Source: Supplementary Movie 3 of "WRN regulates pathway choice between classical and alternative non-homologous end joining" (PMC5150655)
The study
The authors ask what the Werner syndrome protein WRN does in the repair of DNA double-strand breaks in human cells. They make breaks with a laser and film fluorescently tagged repair proteins in living cells.

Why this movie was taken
AG11395 fibroblasts from a Werner syndrome patient lack WRN. Here they were transfected with mCherry-WRN and YFP-MRE11; a companion movie shows YFP-MRE11 in these cells without WRN. Breaks were made along a short track with a 435 nm laser on a spinning disk confocal microscope. Three panels show the same field: mCherry-WRN (left, shown orange-yellow), YFP-MRE11 (middle, yellow) and merge (right). The white arrows are not explained; they probably mark the irradiated site. The red clock runs from about -7 s to 5 min 6 s; zero is probably the laser hit. The methods give 10–20 s intervals, but the file seems more finely sampled. Scale bar 5.40 µm as printed. Identification rests on caption, file order and labels; a U2OS movie uses the same two proteins.

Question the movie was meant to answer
How does the distribution of each tagged protein behave over time around laser irradiation, and where and when does any change occur?

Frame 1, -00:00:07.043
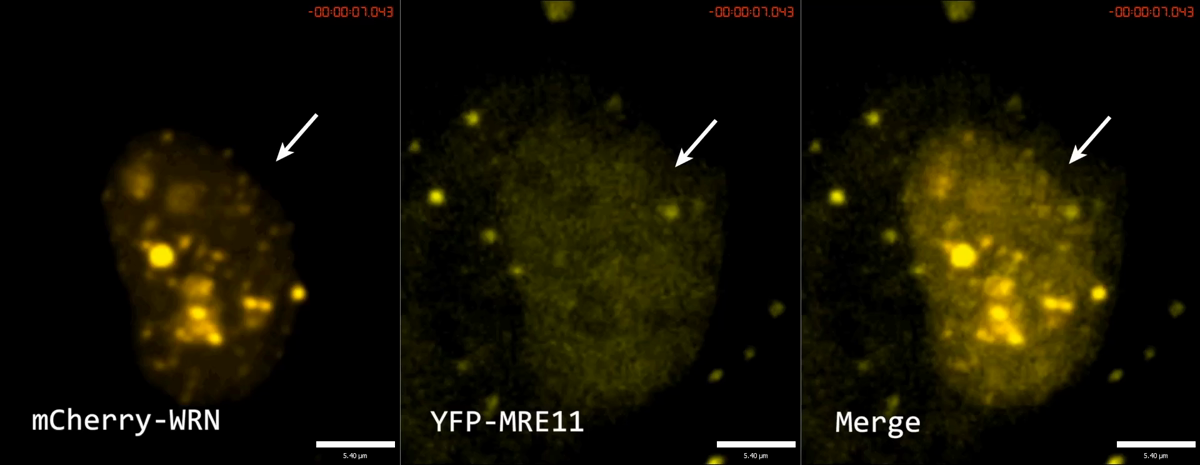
This is the nucleus of a living Werner syndrome fibroblast that lacks its own WRN and now carries mCherry-WRN, alongside YFP-tagged MRE11. From other work, WRN is a RecQ helicase and exonuclease, often concentrated in nucleoli of undamaged cells and released after damage [PMC3927811]. MRE11 is the nuclease of the MRE11-RAD50-NBS1 complex, which senses broken ends, helps activate ATM and starts the end resection that steers repair toward homologous recombination or alternative end joining. The laser will break DNA along a short track, testing whether, when and where each protein gathers when WRN has been put back.

Seven seconds before clock zero, the cell is in its resting state. WRN is unevenly distributed, with intense foci and broader patches over a dim nucleoplasmic pool. Some patches may be nucleoli, while the brightest round foci could be nuclear bodies or clusters caused by overexpression; no marker here distinguishes them. MRE11 is faint and nearly even through the nucleus, without matching the WRN foci, as expected of a mobile pool awaiting ends. Its displayed signal is roughly three times that of the surrounding haze, which extends past the WRN-defined nucleus with scattered puncta, probably cytoplasmic protein, vesicles or autofluorescence. Neither protein forms a track anywhere in the nucleus, including where the arrow points inward from its margin, so later enrichment can be judged against this baseline.

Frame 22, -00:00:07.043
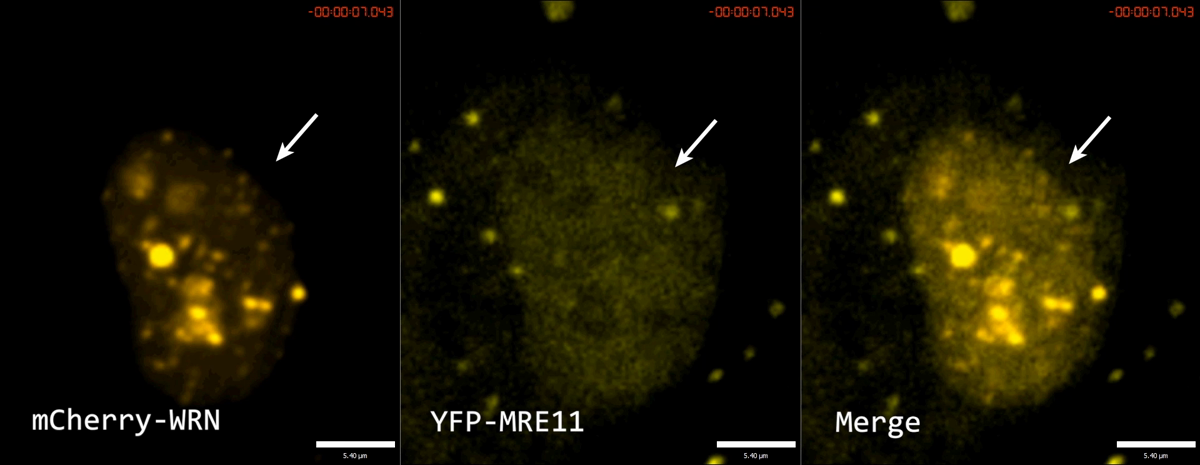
Neither repair protein has moved, and no damage response has begun. The clock still reads about 7 s before zero, so this is probably the same pre-irradiation image held on screen rather than a further stretch of the cell's life. WRN keeps the same bright foci and dimmer patches over its weak nucleoplasmic pool, and MRE11 remains diffuse, with no line of either protein near the arrow.

Because no recorded time has passed, this unchanged pattern cannot tell us whether WRN is stably held in its foci or exchanging quickly with the nucleoplasm, nor how fast MRE11 diffuses. It only confirms the starting state: restoring WRN has not by itself drawn visible MRE11 into the WRN foci. Any recruitment has to be judged from the first frame in which the clock advances.

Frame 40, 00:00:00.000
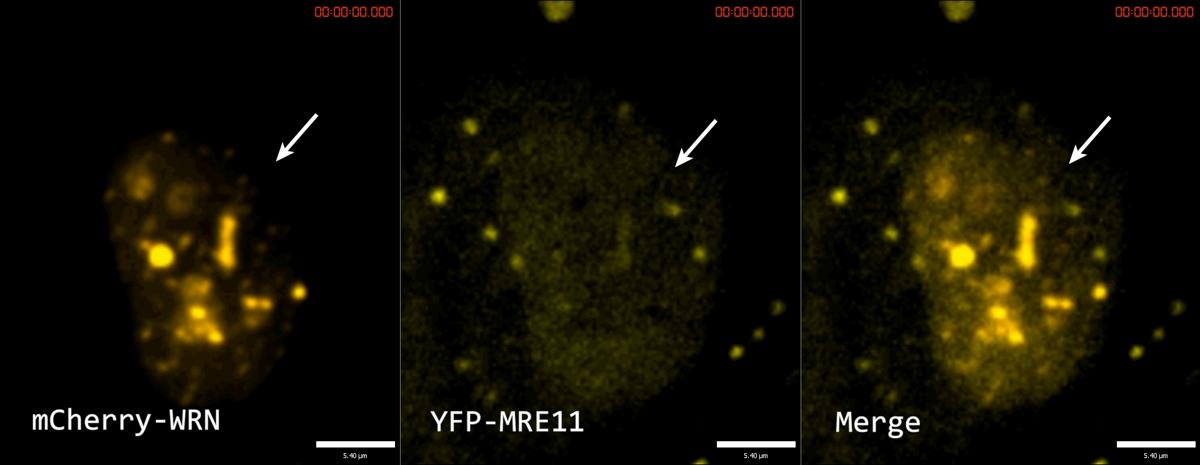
WRN has gathered on damaged DNA within at most about 7 s, forming a dense track roughly 3.5 µm long and 1 µm wide inside the nucleus where only a few weak foci lay before. Clock zero is therefore probably the first image after the laser hit. The damaged stretch lies inside the nucleus, about 2–3 µm from the arrow tip.

The nucleoplasm and small foci beside the track have lost WRN, so nearby mobile molecules were probably captured; the WRN signal of the whole nucleus also falls by roughly a tenth, so some bleaching probably contributes. The largest foci persist and seem not to be the main source in this first step. In other work, WRN reaches laser damage through its HRDC domain, within about a second [PMC3927811]; such lasers also make single-strand and base lesions, so WRN need not be bound only to broken ends.

MRE11 shows just a faint line on the same track. Its nuclear pool dimmed by almost 30% while haze and puncta outside changed little, which probably reflects bleaching of diffusing YFP-MRE11 by the laser and may hide early recruitment. The companion U2OS movie fits this: irradiated nuclei lose about 40% of their diffuse MRE11 at this step, an unirradiated neighbour about 15%.

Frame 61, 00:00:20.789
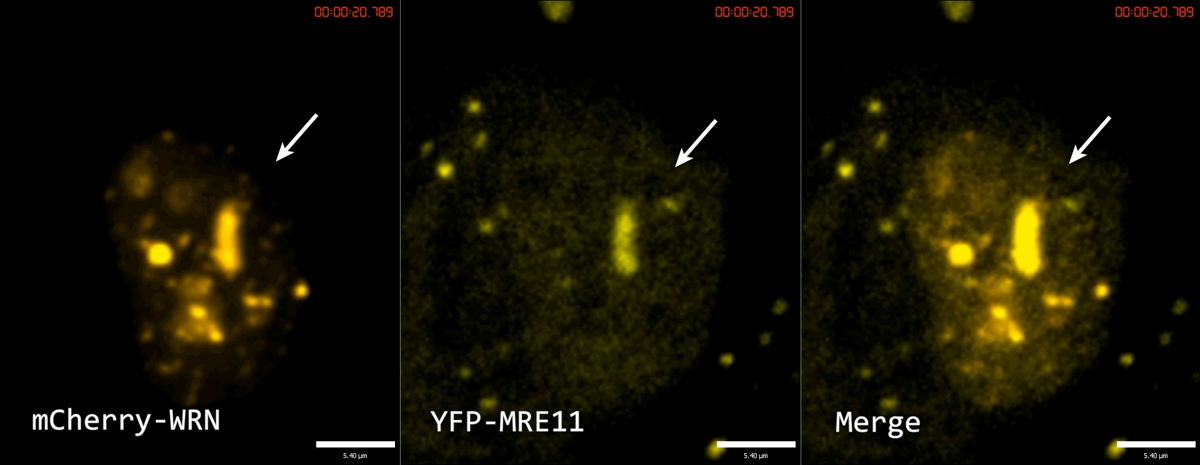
MRE11 has now joined WRN on the damaged DNA. Its barely visible line at clock zero has become a strong track about 4.5–5 µm long, matching the WRN track, so that faint line was probably the start of real recruitment. MRE11, presumably within the MRE11-RAD50-NBS1 complex, is likely binding broken ends. MRE11 does not gather at the older bright WRN foci, so it follows the lesions rather than WRN concentration alone.

WRN keeps accumulating: its track is brighter, about half again as wide, and longer than at zero. Weakly loaded ends of the track have probably filled in, and in other work damaged chromatin also relaxes within seconds to minutes. Meanwhile the cluster of WRN foci and patches in the middle of the nucleus loses nearly a fifth of its signal and the largest focus about a tenth, while the whole-nucleus WRN signal holds. WRN is therefore probably being redistributed, with these stores as well as the nucleoplasm feeding the lesions directly or through the mobile pool.

WRN was clearly visible first, but bleached YFP-MRE11 could exaggerate the lag, and no clock time between 0 and 20.8 s is shown. Co-arrival alone does not show whether either protein recruits or restrains the other.

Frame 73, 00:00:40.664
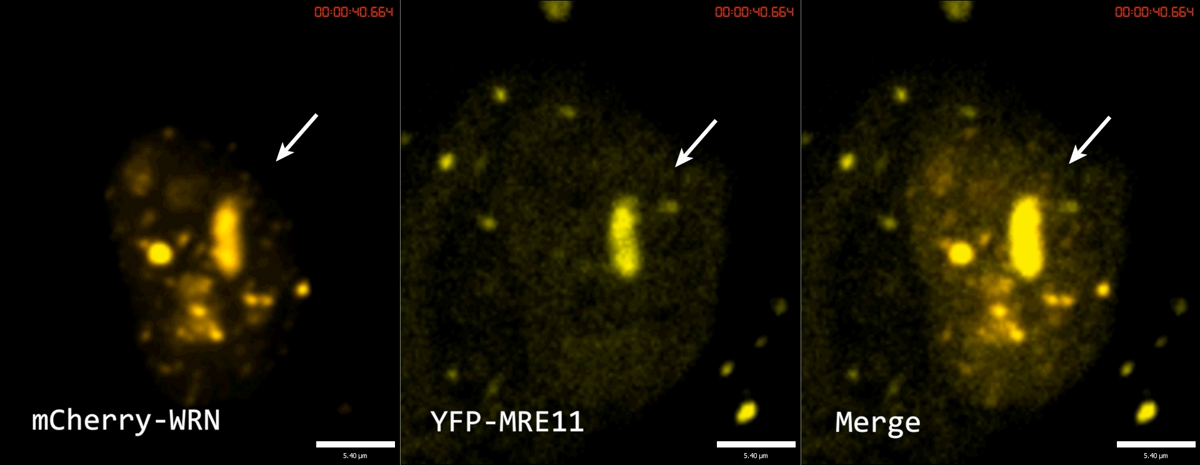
MRE11 is still loading onto the damaged DNA, while WRN is approaching a plateau. Between 21 and 41 s the MRE11 track gains at least half again in signal, widens by about a third, and becomes more evenly filled along its length. The diffuse MRE11 pool does not brighten, so binding at the lesions, rather than a general recovery from bleaching, best explains the rise. More ends may be becoming accessible. In other work, NBS1 binding to MDC1 also holds the MRE11 complex on damage-modified chromatin [PMC8079451], which could add to the widening.

The WRN track gains roughly a further fifth, mainly by broadening. The central WRN cluster dims by about another tenth and the largest focus slightly, again without loss of total nuclear WRN, so they probably go on giving up protein to the mobile pool and the lesions. WRN's early loading, mostly complete by 21 s, followed by MRE11's slower rise suggests different binding steps, though tag brightness and bleaching limit the comparison. WRN's presence does not prevent MRE11 from accumulating here.

The MRE11-channel puncta outside the WRN-defined nucleus shift position while the track stays put, which favours mobile cytoplasmic vesicles over repair foci.

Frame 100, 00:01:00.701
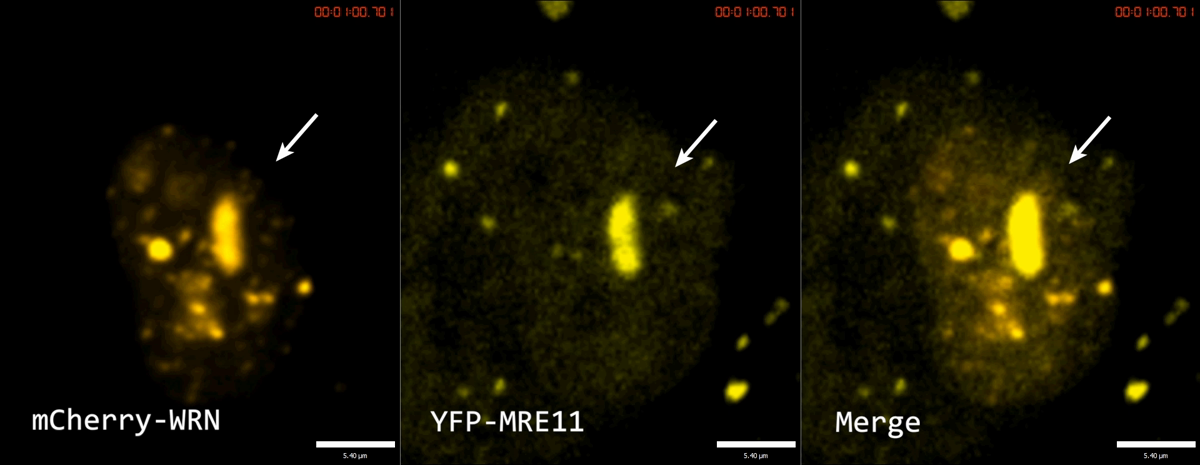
MRE11 keeps accumulating on the damaged DNA a full minute after the probable hit, while WRN has essentially levelled off. The MRE11 track brightens by roughly another sixth and fills in along its length, but hardly lengthens or widens, so more MRE11 complex is being held on much the same damaged chromatin rather than spreading far from it. Slow capture from the mobile pool probably continues, through newly accessible ends or the γH2AX–MDC1 platform; the movie cannot separate these. About half of the track core has reached display saturation, which may hide further gain.

WRN's track keeps its size and gains less than a tenth in signal, consistent with nearly filled binding sites or balanced binding and release. The central WRN cluster goes on fading, to about two-thirds of its level at clock zero, so WRN stores outside the lesion are still shrinking. WRN shows no sign of leaving the track as MRE11 builds up, so the two proteins share the site at this resolution.

Two faint MRE11 puncta now lie at or near the largest WRN focus. They are far weaker than the track and could be vesicles passing above or below the nucleus, so one time point does not establish recruitment there.

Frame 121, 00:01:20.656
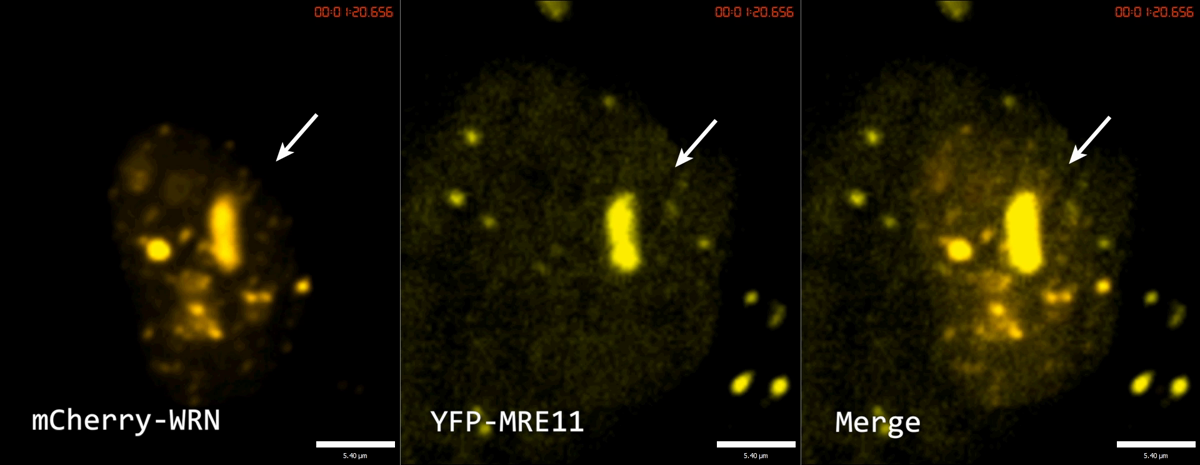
MRE11 is still being held on the damaged DNA at about 80 s, with a further small gain. The MRE11 track becomes more evenly filled, closing the weaker stretch toward its middle, yet keeps nearly the same length and width. Additional MRE11 complex is therefore probably binding the same damaged chromatin, with little sign of spreading along the flanking DNA. Much of the track is now saturated on display, so a slowing of loading cannot be told from hidden gain.

WRN stays on the track at about the same level, now for at least a minute beside MRE11. Continuous exchange with the nucleoplasm could maintain this just as well as stable binding; photobleaching of the track would be needed to distinguish them.

The MRE11 puncta near the largest WRN focus have faded or moved, while the WRN focus is unchanged. This favours passing vesicles over recruitment there, and the cytoplasmic puncta again rearrange while the track stays fixed within the nucleus.

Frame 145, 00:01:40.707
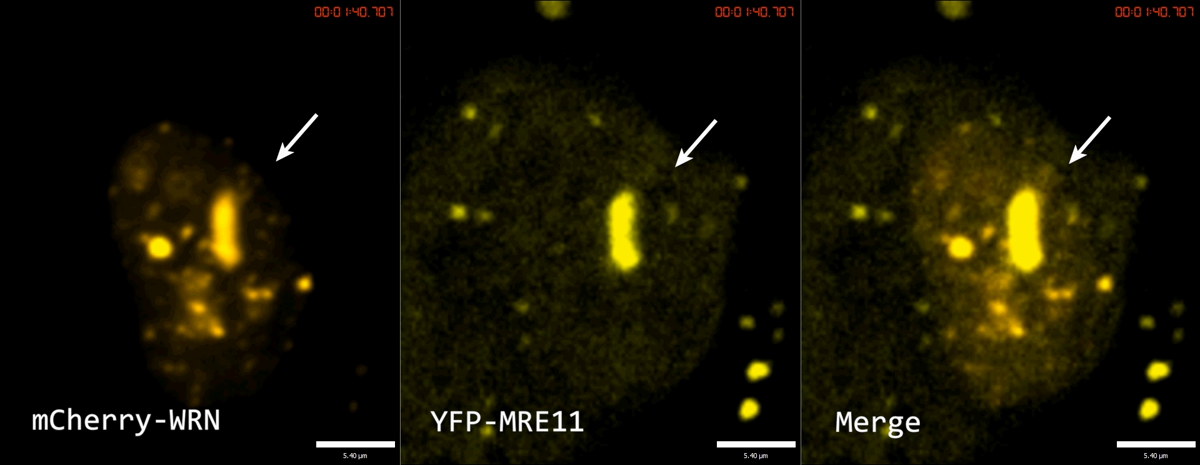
The damaged DNA now holds both proteins in a near-steady state. Between about 81 and 101 s the MRE11 track gains no clear length or width, and its last unevenness smooths only slightly. Its core is saturated on display, but its unsaturated edges also fail to spread, so net loading has probably slowed as available ends and chromatin platforms fill, or as release begins to match binding. WRN likewise keeps its track and its large foci, so MRE11 build-up has still not displaced it.

The track and WRN foci shift together by only a fraction of a micrometre, as expected of chromatin carried by slight nuclear drift. The bright MRE11 puncta outside the nucleus have meanwhile rearranged over roughly a micrometre or more, too far for that drift to explain. This strengthens the reading of mobile cytoplasmic vesicles, though whether they contain YFP-MRE11 or are autofluorescent remains unknown.

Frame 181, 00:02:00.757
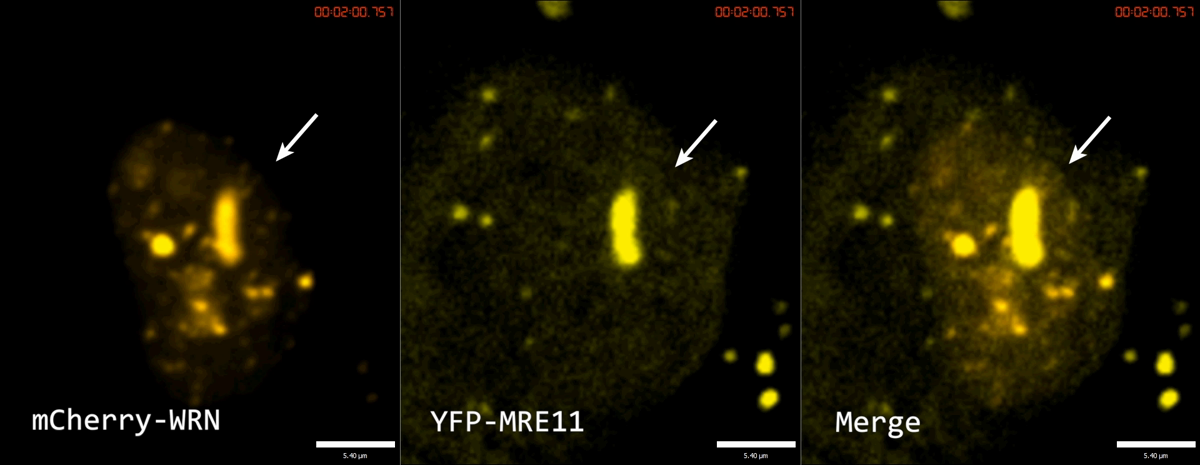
The damaged DNA keeps both repair proteins at two minutes, with no sign of a new recruitment phase. The MRE11 track gains neither length nor evenness, which supports the near-steady state inferred at 101 s, although its saturated core could hide small gains or losses. WRN remains along the same track, so about 100 s of shared occupancy has still not led to visible displacement of either protein.

Both tracks look marginally slimmer. If real, this could mean that relaxed chromatin is beginning to recompact, as reported in other cells over minutes, or that weakly bound protein is leaving the edges. A small focus change would slim both tracks too, so one time step cannot establish release.

The large WRN foci persist without gathering MRE11, so MRE11 retention remains specific to the lesions. The track and foci again drift slightly together, while MRE11-channel puncta outside the WRN-defined nucleus rearrange independently, as expected of vesicles.

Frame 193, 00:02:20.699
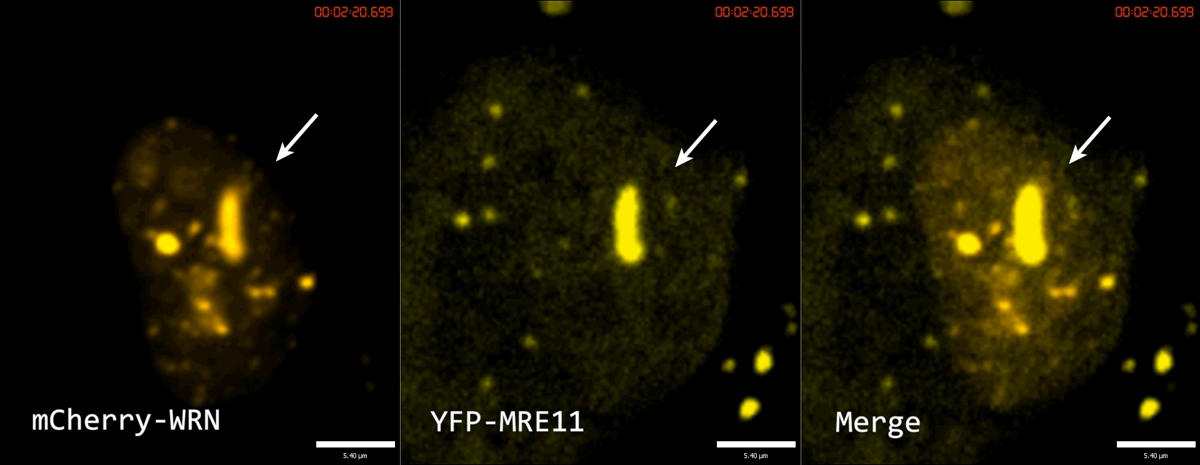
The damaged DNA still holds both repair proteins at about 140 s, so the near-steady state continues. WRN stays along its track at nearly the same level, now after about two minutes beside MRE11, which again gives no sign that either protein evicts the other.

The MRE11 track tapers slightly at one end, and the WRN track again looks a little slimmer. This weakly supports the marginal thinning noted at 120 s. Slow loss of loosely bound protein or early chromatin recompaction could cause it, but so could a small change in focus, and saturation hides any change in the MRE11 core.

The track and the largest WRN focus drift together by roughly 0.3 µm, and that focus still gathers no MRE11. One bright MRE11-channel punctum moves about 1.5 µm while its neighbour barely shifts. Such independent movement fits vesicles, though these two lie beyond the diffuse MRE11 haze, so they may sit in thin peripheral cytoplasm or even outside this cell.

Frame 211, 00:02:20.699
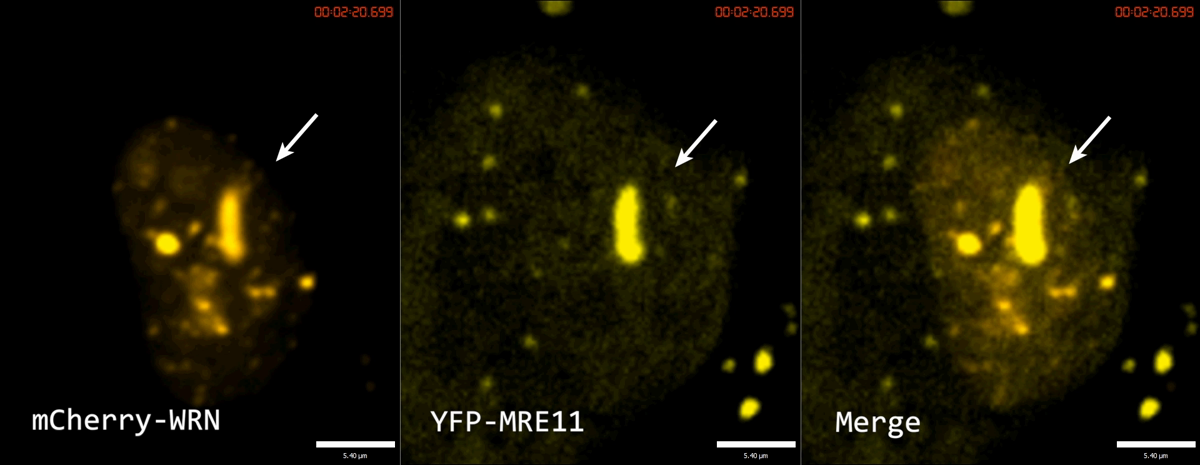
Neither repair protein changed on the damaged DNA, because no recorded time has passed. The clock still reads about 140.7 s, and even the cytoplasmic MRE11 puncta, which rearranged in earlier intervals, are motionless, so this is almost certainly the same image held on screen. The stillness therefore adds no evidence that WRN or MRE11 is stably bound, and it cannot test the slight thinning of the tracks noted at 120 and 140 s.

The hold suggests that the file's apparently finer sampling comes from repeated images, with real exposures about 20 s apart, as the methods allow. At that spacing, WRN's lead over MRE11 is known only coarsely, and binding and release on a scale of seconds would go unseen. Loss of either protein has to be judged once the clock advances.

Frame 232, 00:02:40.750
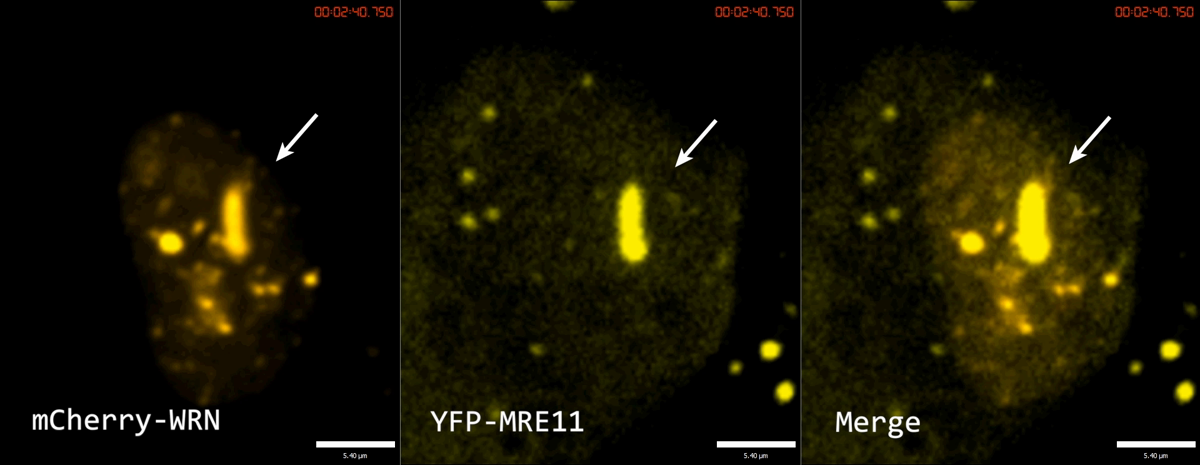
The damaged DNA still holds both repair proteins at about 161 s, and neither shows net loading or loss over this real 20 s step. The MRE11 track keeps its length and width, so the slight thinning suspected at 120 and 140 s has not continued. That weakens steady release or recompaction as its cause and makes a small focus change more likely, although saturation still hides changes within the core. WRN holds nearly the same level along its track, and its large foci remain free of matching MRE11.

The track and foci again move together by about 0.3 µm, as expected of chromatin carried by a drifting nucleus. MRE11-channel puncta outside the WRN-defined nucleus behave differently: one in the cytoplasmic haze appears to shift by well over a micrometre while close neighbours hardly move, and another at the edge of the haze disappears. This fits vesicles moving or leaving focus, though identities are uncertain across 20 s gaps.

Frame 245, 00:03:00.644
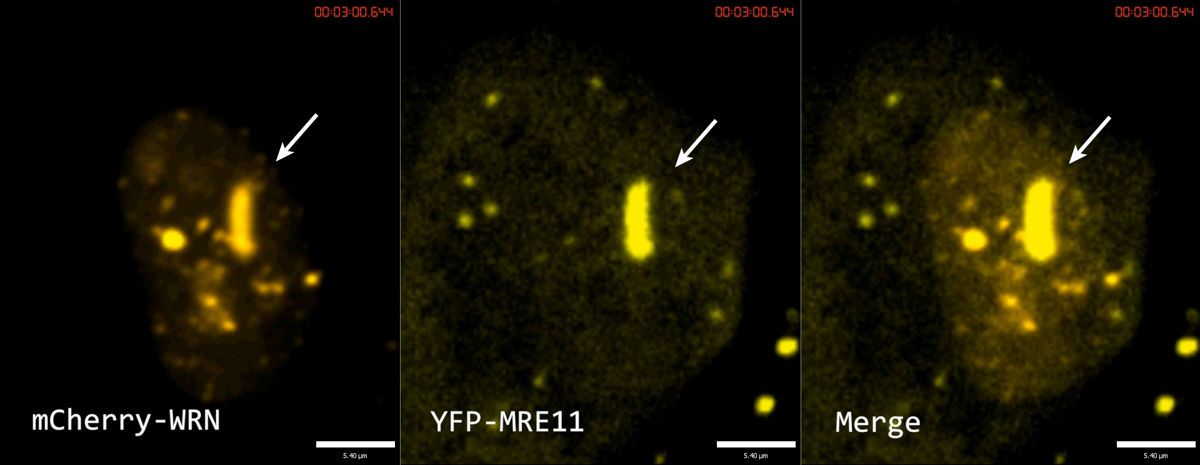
The damaged DNA still holds both proteins three minutes after the probable hit. The MRE11 track keeps its length and width, with no spread along neighbouring chromatin, so its near-steady state continues, though its saturated core could hide modest change.

The WRN track dims slightly along its crest, while its width does not shrink and its total signal is unchanged. The same WRN spread a little more broadly fits a slight focus or tilt change better than release. A small WRN focus beside the largest one brightens by about a third at the same step, as if it were entering focus, though WRN gathering there cannot be excluded; the largest focus stays bright.

The track shifts by roughly 0.4–0.5 µm, slightly farther than the largest WRN focus, and the gap between them widens a little. The nucleus is therefore probably rotating or deforming slightly, not only drifting. The edge of the MRE11 haze also moves outward by about half a micrometre or more, which may be slow movement of the cell margin. A faint MRE11 punctum appears inside that edge, and the bright ones beyond it rearrange, still without any tie to the lesions.

